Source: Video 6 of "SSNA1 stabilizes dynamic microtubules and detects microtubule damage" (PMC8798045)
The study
The authors use purified proteins and TIRF microscopy, with no cells, to test what human SSNA1 does to microtubule ends and lattices, and how it relates to spastin, an enzyme that uses ATP to sever microtubules.

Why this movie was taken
It follows SSNA1 and spastin together on one mixed population of microtubules. Taxol-stabilized, TAMRA-labeled microtubules (bovine brain tubulin) were attached to a coverslip and incubated with 2 µM 647-SSNA1 for 10 min; more microtubules were then added, so SSNA1-coated and non-coated ones share the field. Then 25 nM GFP-spastin (human, truncated del227) was added with 1 mM ATP. Panels: microtubules (top left), 647-SSNA1 (top right), GFP-spastin (bottom left), merge (bottom right; microtubules red, SSNA1 cyan, spastin blue). The clock is min:s, from 00:00 to 09:30; the methods give one image every 15 s for 10 min. Scale bar 10 µm.

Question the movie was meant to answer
After spastin and ATP are added, where is spastin seen, and what happens over time to microtubules with and without SSNA1?

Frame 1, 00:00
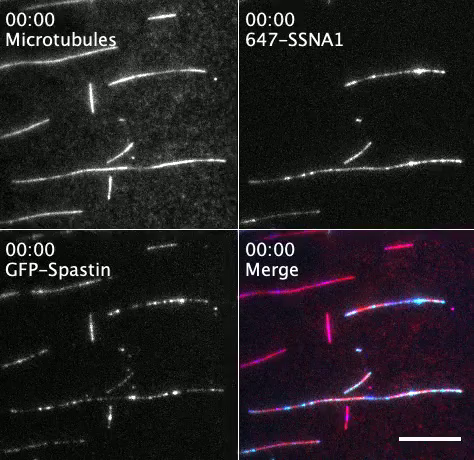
Spastin is already bound along both kinds of microtubule, but severing has barely begun, if at all. This is a purified system: taxol-stabilized microtubules fixed to glass, SSNA1, spastin and ATP. Spastin is a AAA ATPase. From other work, it assembles into hexamers that grip tubulin's C-terminal tails and use ATP to pull subunits out of the lattice, until damage outruns repair and the filament breaks. Taxol suppresses spontaneous depolymerization, so lattice loss here should mostly reflect spastin. SSNA1 is a small coiled-coil protein that self-assembles and coats microtubules; the test is whether that coat changes spastin's binding or cutting.

SSNA1 lines the long lower microtubule, the curved one above it and the short oblique one, and more weakly the one at the lower left. The other filaments, including two short, steeply oriented ones, lack detectable SSNA1 and serve as internal controls in the same solution. Spastin decorates these bare lattices, while on coated ones it is patchier, with some bright clusters matching SSNA1-rich spots. SSNA1 therefore does not simply exclude spastin. Most filaments look continuous; the long coated one has a stretch of faint tubulin that SSNA1 still spans, possibly pre-existing damage or a junction between filaments, though early spastin action cannot be excluded.

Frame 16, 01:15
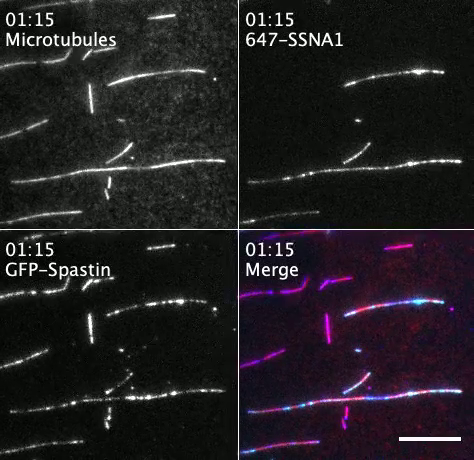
Spastin has begun severing, and every clear break is on a microtubule without detectable SSNA1. Spastin accumulates first: its signal rises along bare lattices from the start, while their tubulin stays continuous through 00:45. By 01:00 the short, steep filament below the long coated one has broken, close to where a bright spastin cluster sat at the outset. By 01:15 the long upper-left filament has split, its new ends swinging apart, with a smaller gap farther along, and the middle-left filament, notched at 01:00, has a gap near its middle. This lag fits spastin removing tubulin piecemeal until the weakened wall gives way, and the bent ends suggest the lattice became flexible or lost its anchorage there.

SSNA1-coated filaments stay intact and keep their coat, although spastin also increases on them. Protection therefore probably involves less spastin loading, less productive pulling, or a reinforced lattice. The long filament's faint-tubulin stretch has not widened, favouring a pre-existing feature. Two other bare filaments remain unbroken, so timing varies.

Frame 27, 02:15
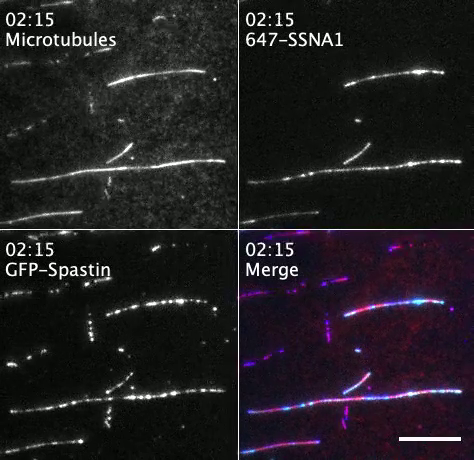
Spastin is now dismantling the bare microtubules, having passed from isolated cuts to breaks at many sites along each one. The upper steep filament is whole at 01:30, gapped by 01:45 and a row of faint tubulin remnants by 02:15; the middle-left one also fragments. The short upper-right filament loses its right end at 02:00 and is a curled piece about half its starting length 15 s later, so its lattice probably softened before failing. The bent end at the upper-left break is lost too. Spastin disappears with the lattice and lingers as puncta on the remnants, as expected if tubulin supplies its binding sites. Near-synchronous failure suggests that damage built up in parallel along each wall, though fragment detachment may speed the loss.

SSNA1-coated filaments remain continuous and keep their coat while spastin stays bound or brightens in bead-like clusters. On the curved and long ones it now averages as much as it did on the upper-left and middle-left bare lattices when they broke. This weakens reduced loading as the sole explanation and favours a block after binding, such as less productive pulling or a reinforced lattice, although local spastin densities still vary. Along the long filament's faint stretch, tubulin, SSNA1 and spastin have all brightened, perhaps because that segment settled toward the glass.

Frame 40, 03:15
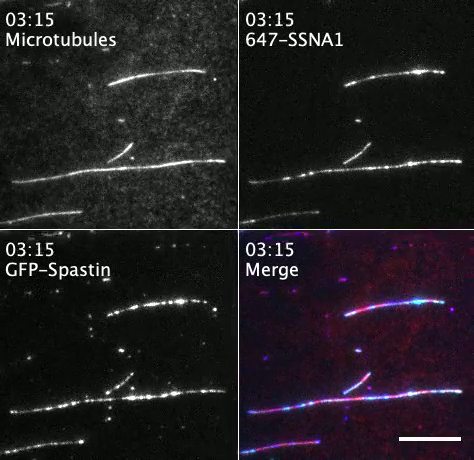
Spastin has now nearly cleared the bare microtubules, completing the step from severing to lattice loss. Most of this happens by 02:45: tubulin along the two steep filaments and the middle-left one fades to almost nothing, then the last remnants dwindle more slowly. The surviving piece of the upper-left filament shrinks stepwise to a stub, so short fragments keep losing tubulin, probably through further extraction and depolymerization from newly exposed ends, though detachment of small pieces could contribute. Spastin is lost in parallel. A few puncta persist where tubulin is barely detectable, perhaps on oligomers held at surface attachment sites or on the glass itself.

SSNA1-coated filaments keep their length, tubulin and coat, with spastin still bound along them. Even the weakly coated lower-left filament survives, suggesting that a sparse coat can protect. Spastin in this solution is clearly active, so persistence of the coated lattices reflects resistance rather than enzyme failure.

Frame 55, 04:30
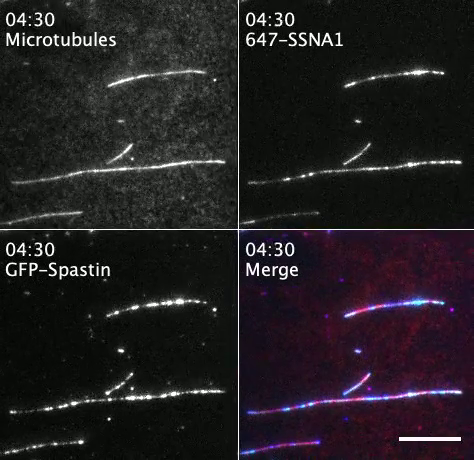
Spastin is finishing off the last uncoated lattice, while SSNA1-coated microtubules persist under the same enzyme. The upper-left stub loses its remaining tubulin gradually, and its spastin shrinks to a faint spot by about 04:00. The bare filament along the upper edge of the field shrinks to a single bright spot, and several spastin puncta marking the former steep filaments fade. This again fits spastin needing tubulin to stay bound, but one bright punctum persists on the former lower steep filament where tubulin is no longer detectable, so some spastin probably sits on tubulin oligomers or on the glass.

The coated filaments neither break nor visibly shorten, but erosion has begun where SSNA1 is sparse. Tubulin along the weakly coated lower-left filament has fallen by about a fifth, and a thinly coated stretch near the left end of the long one has lost nearly half. Well-coated stretches hold most of theirs, and so do compact tubulin spots nearby, so bleaching is an unlikely cause. Spastin clusters stay at nearly the same positions without achieving a cut. Since spastin stays on microtubules for only about 10 s with ATP in other single-molecule work (PMC3521757), the beads are probably preferred rebinding sites. A tiny SSNA1-positive speck also survives, but so do two compact tubulin spots without detectable SSNA1, so survival of such small objects says little about protection.

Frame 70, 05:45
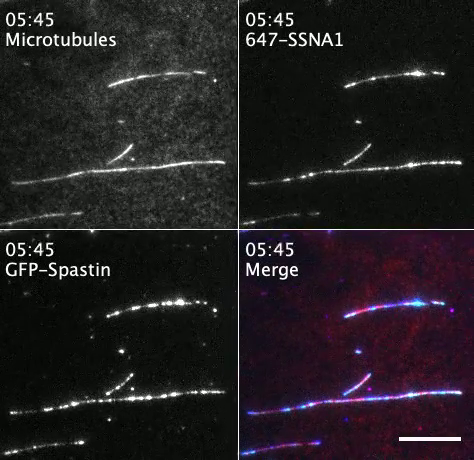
SSNA1 protection now proves incomplete: spastin cuts two coated microtubules at almost the same time. The upper curved filament is gapped by 05:30, just distal to its brightest SSNA1 and spastin cluster, and the weakly coated lower-left one is cut near its right end by 05:30 too. This comes more than four minutes after the first bare lattices broke, so SSNA1 appears to slow severing rather than abolish it. Neither break is sudden: tubulin at the curved site has dropped locally by 05:00 and the lower-left site is notched by 05:15, as expected if extraction slowly accumulates until the wall fails.

Coat density probably sets where this happens. The curved filament breaks at a local dip in its coat present since the start, and the lower-left one is thinly coated along most of its length. Tubulin, coat and spastin all fall at both gaps, suggesting that SSNA1 leaves with the lattice or loses its support there. This qualifies my earlier suggestion that a sparse coat can protect: it may only buy time. The long filament has also developed a narrow notch just left of the oblique one since about 05:00, with a small sideways step, probably a further weak point or a cut too narrow to resolve. The cut filaments keep their distal pieces, unlike the rapidly dismantled bare ones, and the oblique filament remains unbroken.

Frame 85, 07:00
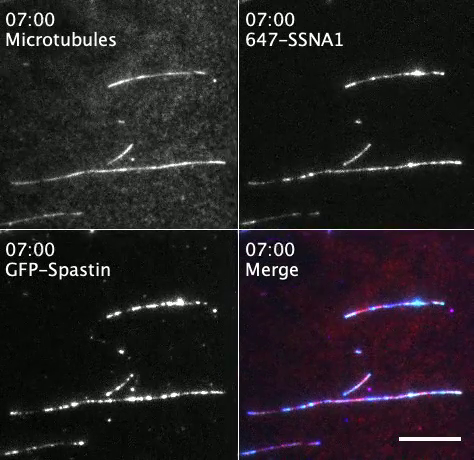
Spastin makes slower headway against the SSNA1-coated lattices over these 75 seconds, even where it has already cut them. The gaps in the curved and lower-left filaments barely widen, and the pieces beyond them stay in place with tubulin, coat and spastin. The lower-left cut is nevertheless complete: its gap holds essentially no SSNA1, and the new end of the longer piece swings out of line at 06:00–06:30 before returning. SSNA1 therefore probably limits what follows a cut mainly by resisting further extraction, since here no coat is seen joining the ends. Bare filaments went from first gap to remnants in about half a minute to a minute and a half. Surface attachment could help keep the pieces aligned.

The long filament's notch left of the oblique one persists with its sideways step. Nearer its left end, where the coat thins between SSNA1 spots, tubulin has sunk close to background at one point and spastin has fallen with it. Its well-coated stretches lose much less. The oblique filament stays whole, though its lower tip is dimming. With no bare lattice left as a control, slowing spastin activity cannot be excluded, although 25 nM enzyme should hardly deplete 1 mM ATP in seven minutes.

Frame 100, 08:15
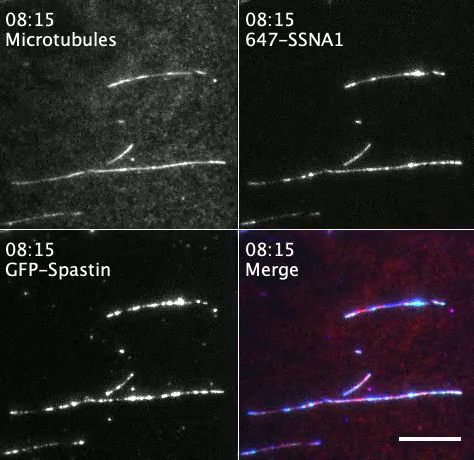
Spastin is still slowly wearing down the SSNA1-coated lattices, and the cut in the upper curved filament now looks mechanically complete. By 08:00 the short distal piece has tilted by about 6° relative to its earlier line, in both tubulin and SSNA1. The two ends are therefore probably no longer joined, whereas some protofilaments or coat may have bridged them before. The distal piece of the lower-left filament also pivots at 07:15–07:30, swinging its inner end aside and back with its coat and spastin, so that end is free too. Both pieces nevertheless keep tubulin, coat and spastin, so separation has not led to the rapid disassembly seen in bare fragments.

Tubulin along the middle of the curved filament has thinned by roughly a fifth in this interval, and the lower-left filament is slightly fainter. Compact tubulin spots nearby hold their brightness, so gradual extraction is more likely than bleaching. At the long filament's notch, left of the oblique one, the two sides stay stepped and both tubulin and coat have sunk further, so this is probably a narrow break whose ends still touch or overlap. The oblique filament remains whole with spastin bound.

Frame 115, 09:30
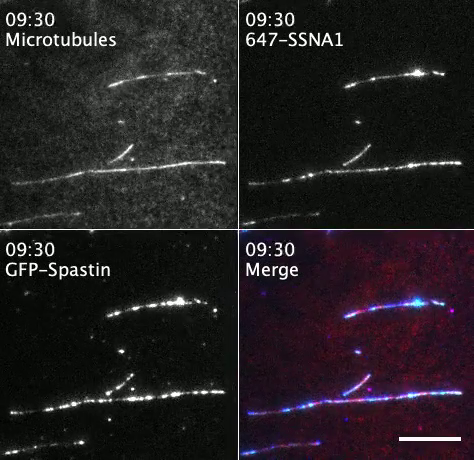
Spastin makes no new clear cut in this last interval, so the SSNA1-coated lattices end the movie eroded but largely standing, more than six minutes after most bare ones were gone. The curved filament's distal piece stays tilted across its gap without shrinking noticeably. Along the main part, tubulin in a middle stretch of about 3 µm is now about as faint as in the cut itself, yet spastin still beads along it and most of its SSNA1 remains. At one point there both tubulin and coat are low, possibly a second break forming. The oblique filament's lower tip has lost most of its tubulin while its coat remains. Compact tubulin spots have not dimmed, so bleaching is an unlikely cause: spastin probably keeps removing subunits slowly, and SSNA1 can stay on a thinned wall, perhaps because its own self-assembly holds it together.

The long filament's notch stays stepped and faint without opening wider, so it is a probable rather than proven cut. Spastin still sits in beads at nearly the same sites. Across the coated filaments, tubulin is best preserved where the coat is dense and most depleted where it is thin. Overall, SSNA1 delays cutting and slows subsequent loss without keeping spastin off; whether it blocks productive pulling or reinforces the lattice cannot be settled here.

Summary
Spastin binds tubulin and uses ATP to pull subunits from the lattice. In this purified system, an SSNA1 coat delayed that destruction without keeping spastin off. At 00:00 spastin already decorated both bare and coated microtubules. It accumulated on the bare lattices for about a minute while they stayed continuous, then cut the first at 01:00–01:15. By 02:15 most were fragmented, by 02:45–03:15 nearly gone, and by 04:30 only traces remained. Spastin mostly left with the tubulin, as expected if tubulin supplies its binding sites.

On coated microtubules spastin brightened into persistent beads, yet none was cut before about 05:00, although thinly coated stretches were losing tubulin by 04:30. The curved and the weakly coated lower-left filaments were both cut by 05:30, and the long one gained a narrow notch from about 05:00, probably also a break. None then collapsed: the distal pieces pivoted or tilted, showing free ends, but survived to 09:30 while tubulin became patchier. Only the oblique filament showed no break. SSNA1 probably slows both the cut and the subsequent loss.

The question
The movie answers clearly where spastin goes and what happens to the microtubules. Spastin binds both populations at 00:00 and rises on both. By 02:15 bare filaments are fragmented while coated ones are continuous, and by 04:30 only coated filaments remain as extended lattices, with spastin still bound. The frames from 05:30 to 09:30 show that protection is incomplete, with cuts and thinning. Video 5 of the same study, with different spastin and separate fields, points the same way: coated microtubules outlast controls, but one is cut. The movie answers only partly how strong protection is, because it includes few coated filaments and coat density varies. It does not show the mechanism: blocked pulling, a reinforced lattice and altered spastin assembly all remain possible.

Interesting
1. Coat density seems to set local survival. Among roughly 0.8 µm segments of the four coated filaments, the thinnest-coated third kept about half of its tubulin and the thickest third about 85%; the curved filament broke at a dip in its coat beside a shared SSNA1–spastin cluster. Spastin is also brighter where SSNA1 is dense, so binding alone does not predict loss. The two proteins interact in other work (PMC4229207), so SSNA1 might hold spastin unproductive; that is a guess. Neighbouring segments are not independent: map cuts against coat on many filaments, and test binding without microtubules.

2. SSNA1 and spastin still span a stretch of the curved filament where tubulin by 09:30 is about as faint as in the cut. SSNA1 may hold a thinned wall together. Compact tubulin spots keep their brightness, which argues against bleaching, but they may not behave like lattice. Omit ATP to test this, and examine the lattice by electron microscopy.

3. The long filament's faint-tubulin stretch at 00:00 brightens between 01:30 and 03:15 but reaches only about two-thirds of its neighbours. SSNA1 and spastin rise there too, so a segment may have settled toward the glass. Yet its coat was already as bright as its neighbours' when tubulin was under half, so sparse tubulin under a dense coat remains possible; re-incorporation of released tubulin is less likely. The change is clear, its cause uncertain. Add differently labelled tubulin and vary TIRF depth.

